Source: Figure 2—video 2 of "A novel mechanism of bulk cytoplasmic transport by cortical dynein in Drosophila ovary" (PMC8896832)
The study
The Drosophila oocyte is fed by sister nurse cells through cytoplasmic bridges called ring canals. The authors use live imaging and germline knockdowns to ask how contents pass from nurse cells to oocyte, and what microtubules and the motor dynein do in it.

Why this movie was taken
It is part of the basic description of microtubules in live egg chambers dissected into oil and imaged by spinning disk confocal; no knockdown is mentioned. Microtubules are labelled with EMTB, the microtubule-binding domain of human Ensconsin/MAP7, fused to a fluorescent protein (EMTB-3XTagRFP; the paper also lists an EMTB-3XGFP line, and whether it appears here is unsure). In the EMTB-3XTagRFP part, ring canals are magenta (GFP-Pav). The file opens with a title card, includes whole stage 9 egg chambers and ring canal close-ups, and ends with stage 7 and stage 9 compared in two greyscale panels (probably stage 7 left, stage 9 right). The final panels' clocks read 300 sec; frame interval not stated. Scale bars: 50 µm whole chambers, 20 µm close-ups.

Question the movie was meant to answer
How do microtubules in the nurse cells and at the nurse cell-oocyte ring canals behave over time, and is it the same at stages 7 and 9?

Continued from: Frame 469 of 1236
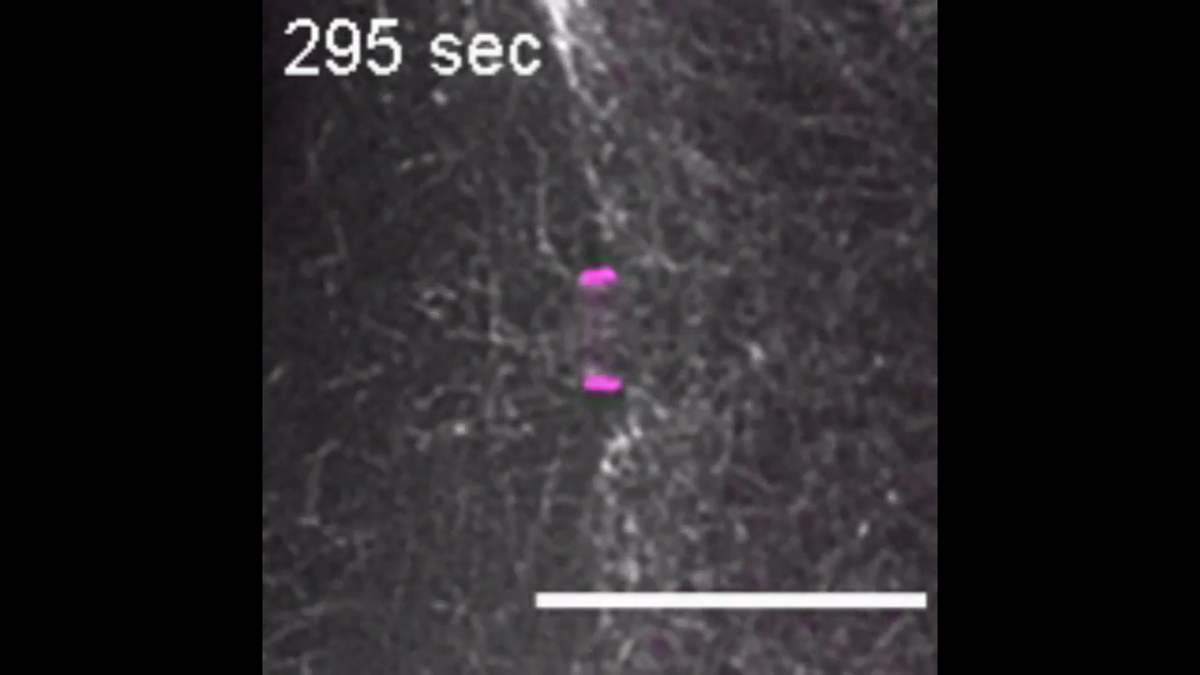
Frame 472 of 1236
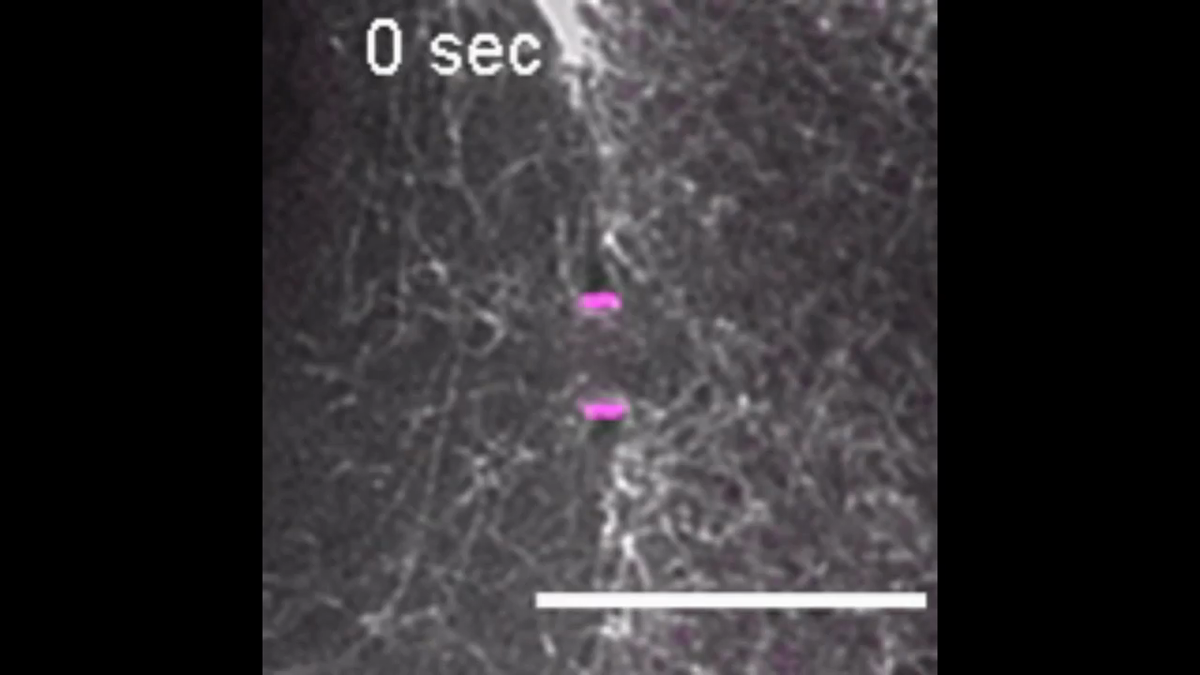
The recording has restarted, with the clock going from 295 s back to 0 s, so the return of long nurse cell strands and a sharper oocyte mesh is a replay, not regrowth. Seen side by side, start and end show the canal still about 5.6 µm wide, displaced roughly 1.2 µm along the border over five minutes. Nearby border filaments shift similarly, so this is probably drift of the chamber rather than ring remodelling.

With the title gone, the lumen at 0 s is about as bright as the nurse cell beside it, but its signal is mostly diffuse, with a short EMTB-positive piece by the lower rim. The brighter filaments seen there between about 195 and 270 s were therefore probably transient occupants of a channel that always holds some EMTB signal, not a permanent track. On the oocyte side, curved filaments fan out from near the lower rim. They could be cortical in origin or carried in through the canal.

The dark patches hug the Pavarotti signal so closely that an image-processing halo could contribute, so they are weak evidence that microtubules are excluded there.

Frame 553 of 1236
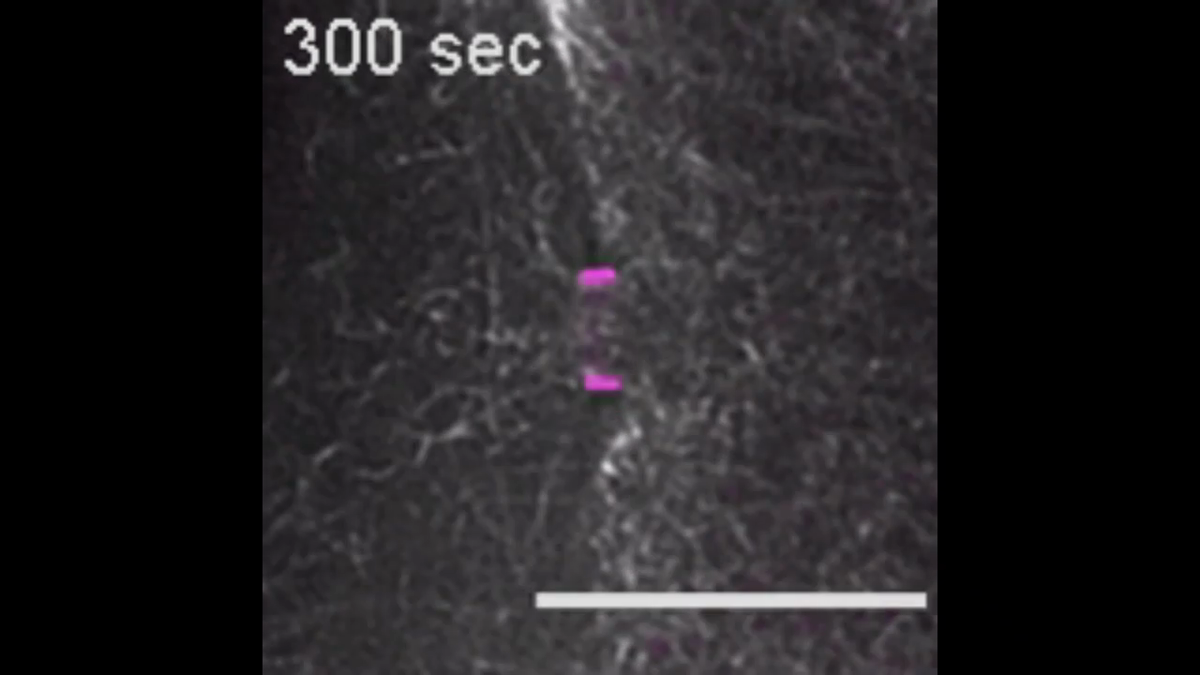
The oocyte's microtubules opposite the canal are pushed inward as well as rearranged. Filaments fanning from the lower rim at 0 s give way by 110 s to a curved front a few micrometres inside the oocyte, with a dimmer zone between it and the opening; by 175 s this has loosened into the general mesh. Across these minutes the mesh just beyond the opening keeps moving away from the nurse cell, at roughly 0.02–0.03 µm/s, while the cortical filaments below the canal stay in place. A front carried by cytoplasm entering through the canal explains this better than cortical filaments reorganising where they lie.

The oocyte's cortical filaments below the canal stay the brightest population there, though individually changed, so something probably keeps renewing or anchoring them.

The ring stays 5.3–5.7 µm wide. A faint Pavarotti band joins its two spots most clearly around 50–60 s and again late, when the focal plane probably catches more of the ring wall. The EMTB filaments in the lumen are brightest from 210 to 260 s and do not follow the Pavarotti pattern, so they are unlikely to be bleed-through from the ring. This is still the replayed recording, and its end is fading out.

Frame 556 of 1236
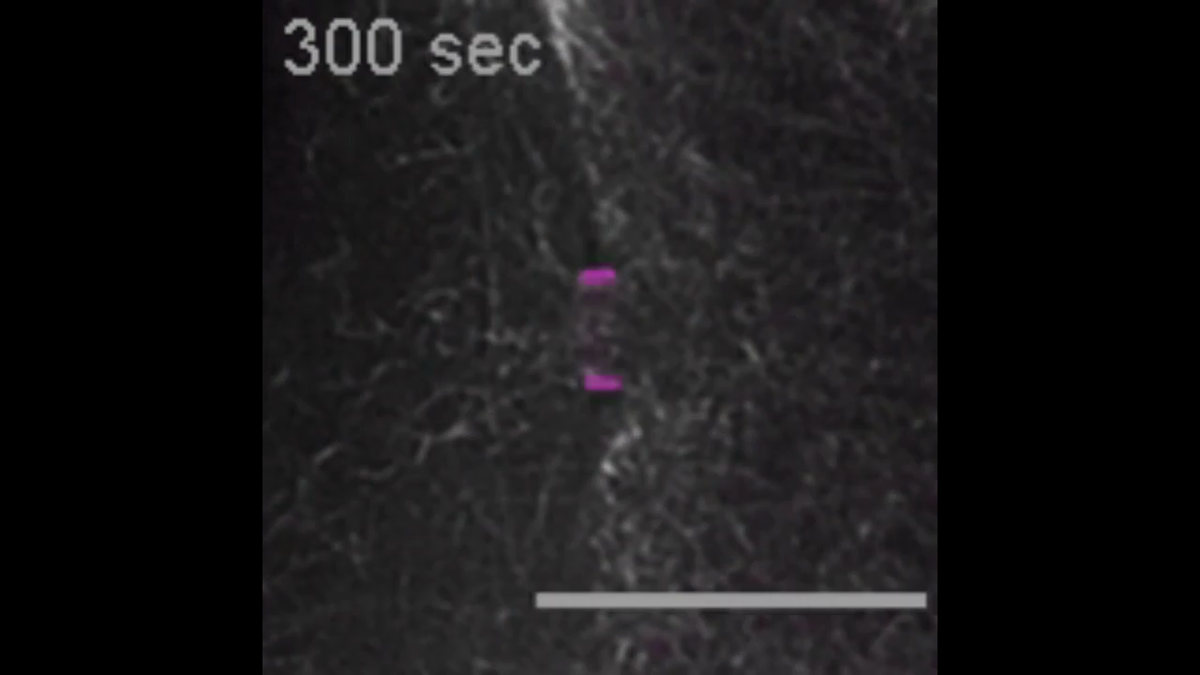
The nurse cell and oocyte do nothing new here: the clock holds at 300 s, and every filament, including the bent bright strand at the oocyte cortex below the canal, keeps its shape and place while dimming. Pavarotti and even the scale bar dim with them, so this is the fade-out, not microtubule loss or a change in the ring.

This close-up therefore ends with an open canal between two networks that each rearrange within about a minute, with the oocyte's mesh moving inward from the canal mouth and not along the neighbouring border. That supports net movement from nurse cell to oocyte. It does not show how it is driven: filaments slid by motors and filaments carried by flowing cytoplasm would both produce it. I have seen none followed from one cell to the other, because the lumen's filaments are short, change shape and leave the plane between the 5 s steps of the recording.

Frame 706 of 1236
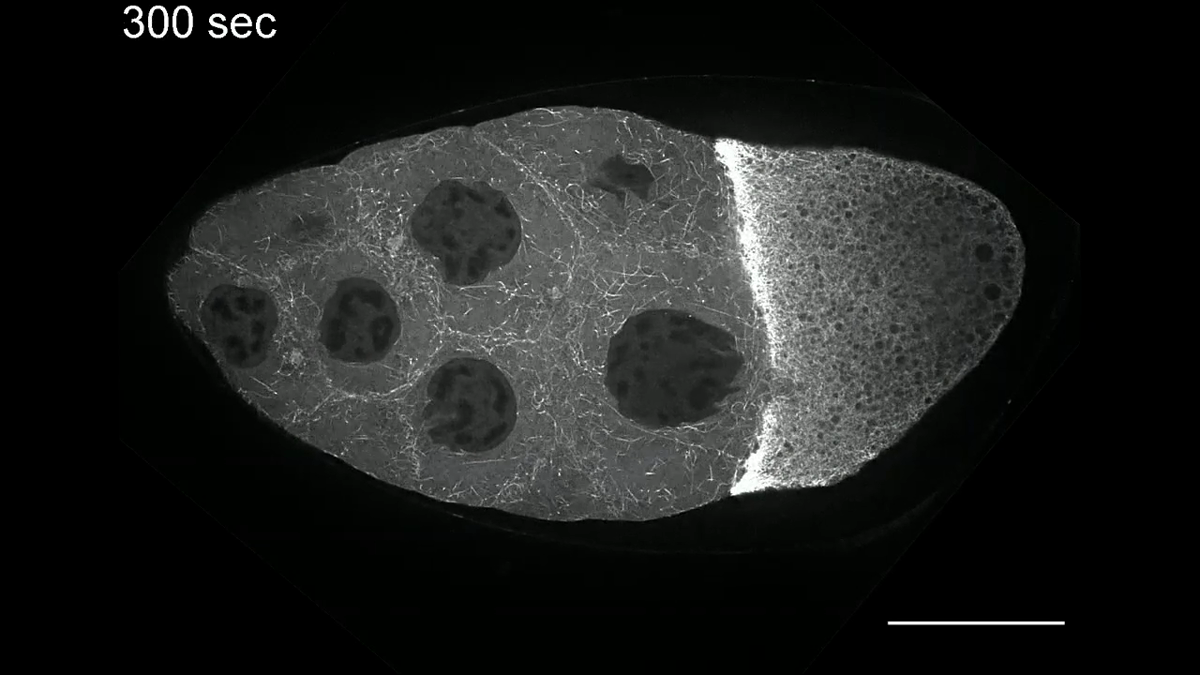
A second egg chamber, now labelled with EMTB-3XGFP, shows the same steady remodelling: between 40 and 300 s the nurse cells' curved filaments change position while their overall mesh persists. This makes it less likely that the behaviour is peculiar to the TagRFP line. Filaments here are spread through most nurse cells, so the anterior density seen earlier may not be general.

The oocyte keeps a far denser array along its anterior cortex, fading posteriorly, with dark inclusions that are probably yolk granules and lipid droplets. One persistent break in this array, beside the large nurse cell nucleus, is probably a ring canal; Pavarotti is not shown here to confirm it. Dimmer material in the break resembles nurse cell cytoplasm protruding into the oocyte, but inward flow is not resolved.

That nucleus goes from a lobed to a smoother outline, keeping indentations facing the oocyte. Cytoplasmic or microtubule forces could deform it, though a shift in focal plane could also contribute.

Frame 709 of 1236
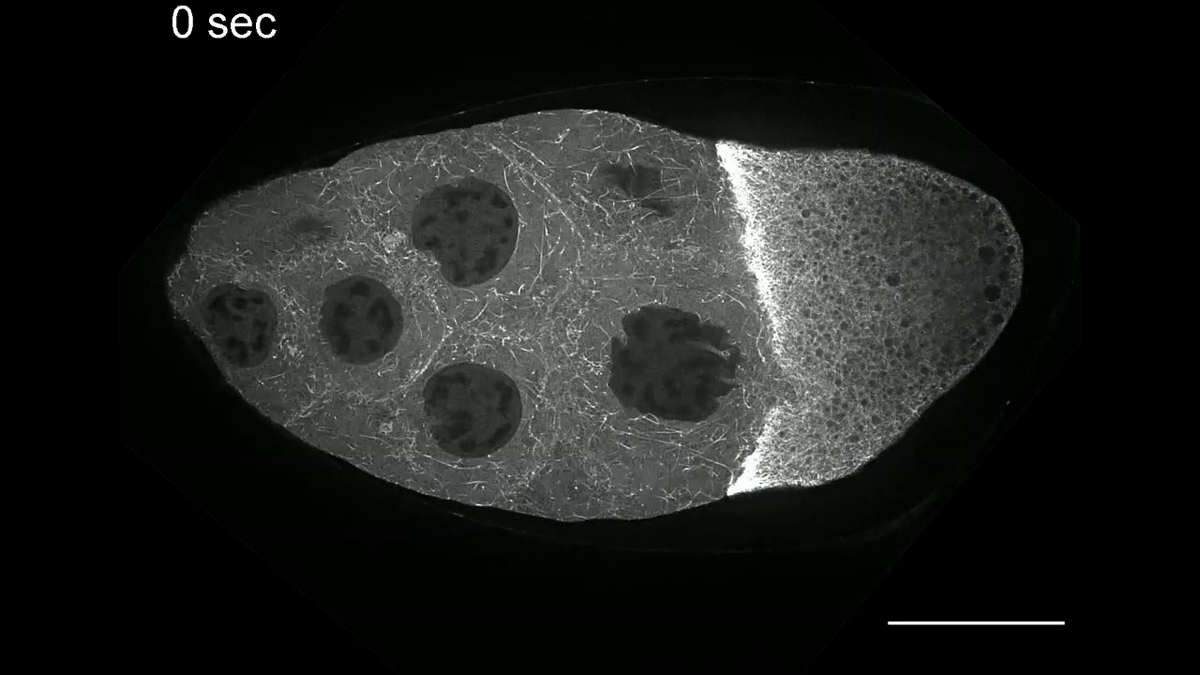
The egg chamber has not jumped to a new state: the clock goes from 300 s back to 0 s, so this is a replay, and the apparent sudden refolding of the large nucleus is the earlier change seen in reverse. Set side by side, the two ends show that the oocyte's dense anterior array and its break stay in place while the nurse cells replace nearly every recognisable filament arrangement.

At 0 s the nucleus beside the oocyte is deeply furrowed, and EMTB-positive streaks run into the furrows on its oocyte-facing side. Cytoplasm with microtubules therefore probably fills these folds and may help to indent the envelope. By 300 s the folds are shallower, yet the lower central nucleus has become more indented, so nuclei are not all simply relaxing.

Several nurse cell filaments look longer at 0 s than at 300 s, but visible lengths rise and fall through the recording, and overall EMTB brightness holds steady. Filaments tilting in and out of focus explain this better than steady shortening or light damage.

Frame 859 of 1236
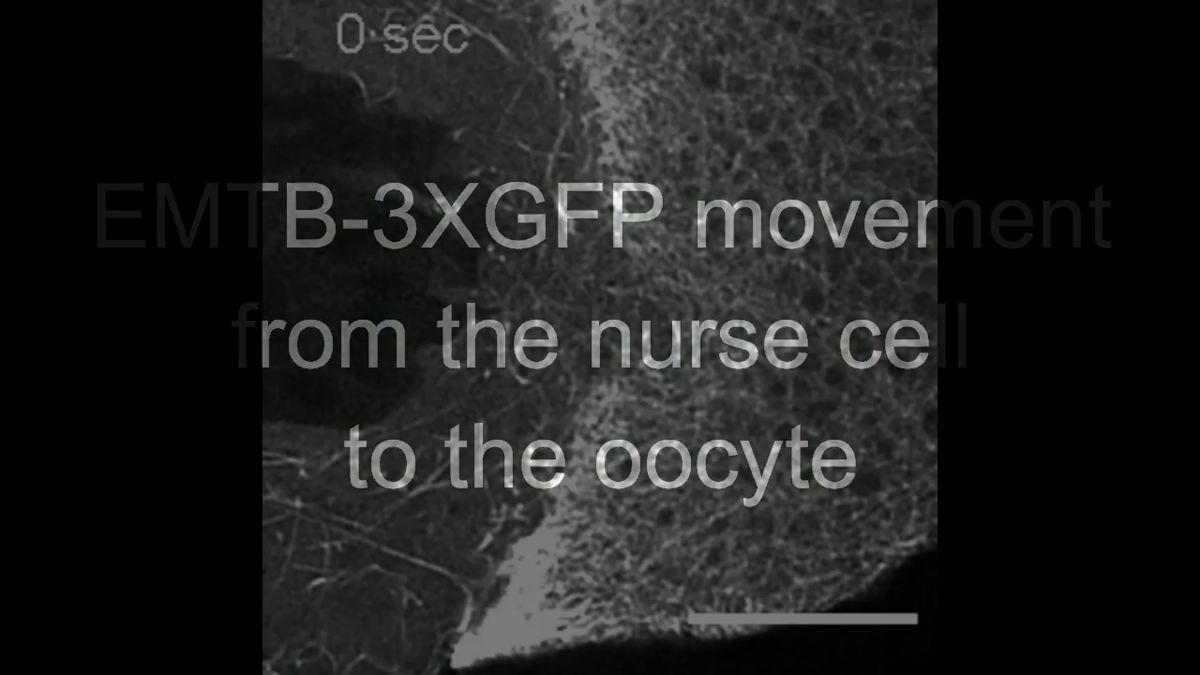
The nurse cell beside the oocyte smooths its nucleus gradually in the replay: its oocyte-facing furrows are still deep at 120 s, and shallower at 255 s, and some clefts remain at 300 s. This argues for slow reshaping, or drift through a folded nucleus, rather than one abrupt push. Meanwhile the nurse cells replace their curved filaments, and the oocyte keeps its dense anterior array. The dimming at 300 s is the fade-out.

A close-up of this same border, taken from the same recording at 0 s, shows nurse cell strands up to nearly 20 µm long below the nucleus, against a finer, denser oocyte mesh. If its bar is 20 µm, the break in the anterior array spans roughly 12 µm, about twice the 5–6 µm canal measured in the TagRFP chamber. The canal can therefore fill only part of it; the oocyte probably also has fewer filaments flanking the opening, perhaps displaced by incoming cytoplasm. The title still covers the break, so passage remains untested.

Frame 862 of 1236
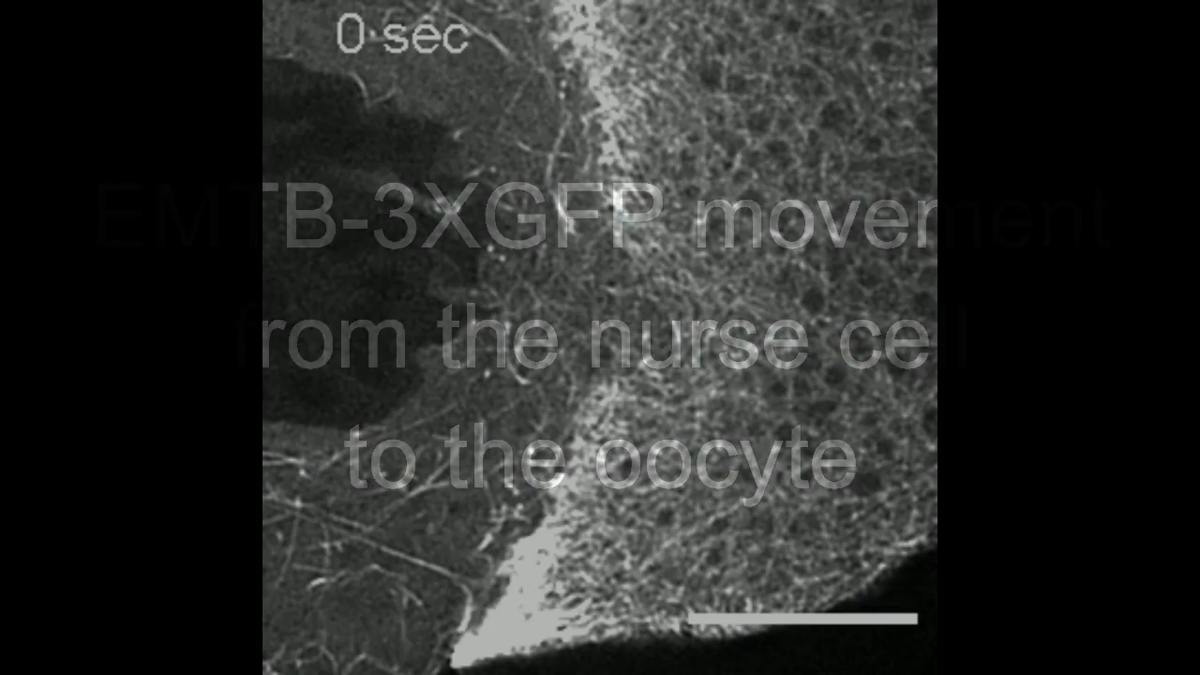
The nurse cell and oocyte do nothing new here: the clock stays at 0 s, and the filaments brighten in place as the picture fades in, so this is not polymerisation or entry.

The clearer view shows a gap in the oocyte's anterior array that is not empty of microtubules. A fine, dimmer mesh fills it and grades into the oocyte's network without a sharp edge, while the nurse cell's longer strands mostly lie below the nucleus or along the border rather than pointing through. If the ring canal is here, cytoplasm on its two sides is probably continuous, but no straight track through it is apparent. The gap's contents could be nurse cell material or simply sparser oocyte filaments.

The oocyte's anterior-lateral corner is so bright that single filaments merge, consistent with heavy cortical nucleation or anchoring there; movement will be readable only in the sparser gap. Farther in, the mesh bends around dark inclusions about 2 µm wide, probably yolk or lipid droplets.

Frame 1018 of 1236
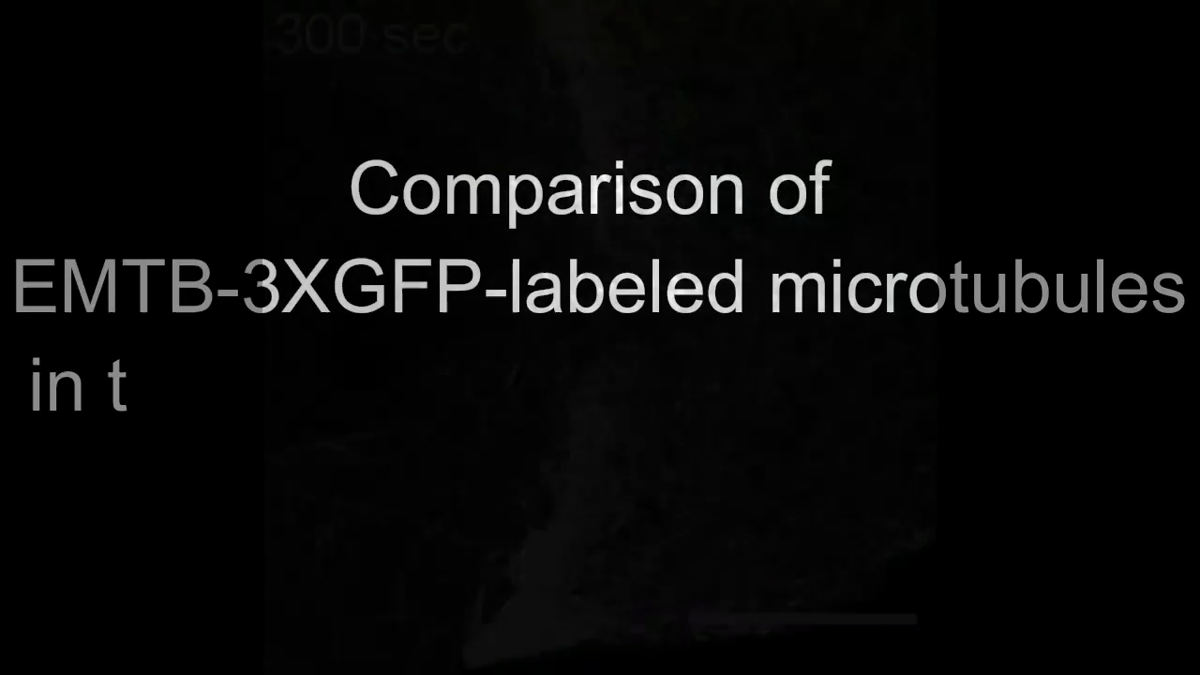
Microtubules and the cytoplasm around them move into the oocyte through the gap in its anterior array. Opposite the gap, the mesh travels inward at about 0.02–0.035 µm/s, advancing 5–7 µm over some 200 s, while the mesh at equal depth above and below shows little net motion. Focus drift would not produce a stream confined to the gap and pointing one way, so this favours nurse cell cytoplasm advancing through a canal.

The advance changes the gap's contents. Curved filaments occupy it at 35 and 90 s. From about 125 s a darker pocket with few filaments opens inside it, and curved filaments line its oocyte side from 155 s and are carried farther in by 210 s. By 285–300 s filaments have refilled the entrance, which is then as bright as at the start. The gap stays 10–12 µm wide throughout.

Nurse cell filaments below the nucleus drift more weakly toward the opening. One strand at least 17 µm long stays recognisable there from 0 to 75 s as shorter ones move around it, so some polymer outlasts the remodelling. No filament is followed all the way across, so sliding and carriage by flow remain alternatives.

The nearby nucleus keeps its folds through 165 s and is smoother by 210 s. The final darkening is the fade into the next comparison.

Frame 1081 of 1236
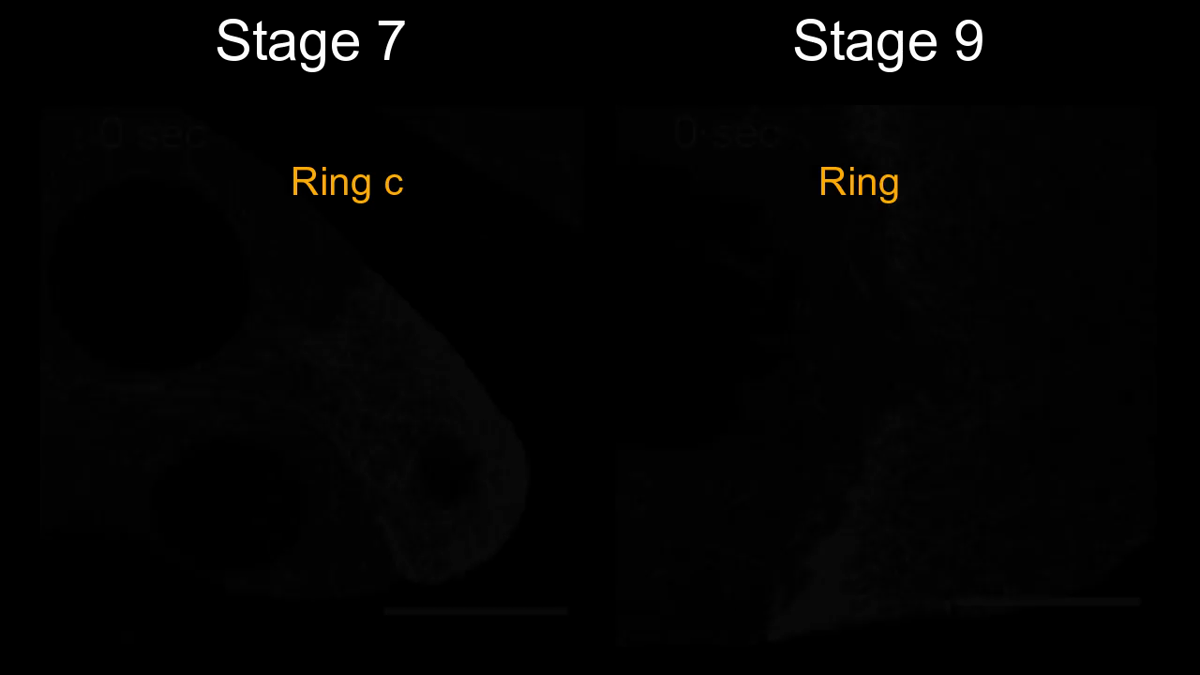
The germ cells show no motion yet: both clocks read 0 s and the chambers are only starting to fade in. The stage 7 oocyte is still a small wedge at the posterior end, beside nurse cell nuclei two to three times wider than the dark round hole in its cytoplasm, probably the oocyte nucleus, which excludes EMTB. Its microtubule signal looks stronger than that of the neighbouring nurse cells and only slightly stronger toward the posterior, without stage 9's bright anterior-lateral corner. In other work, oocyte microtubules are reorganised around stage 7 after a signal from the posterior follicle cells (PMC6433291), so this difference could be developmental, but the image is too dim to be sure.

The stage 9 panel is the same recording as the preceding close-up, so it will not be an independent replicate. The authors are now labelling the ring canals, which should test whether the gap in the oocyte's anterior array is one.

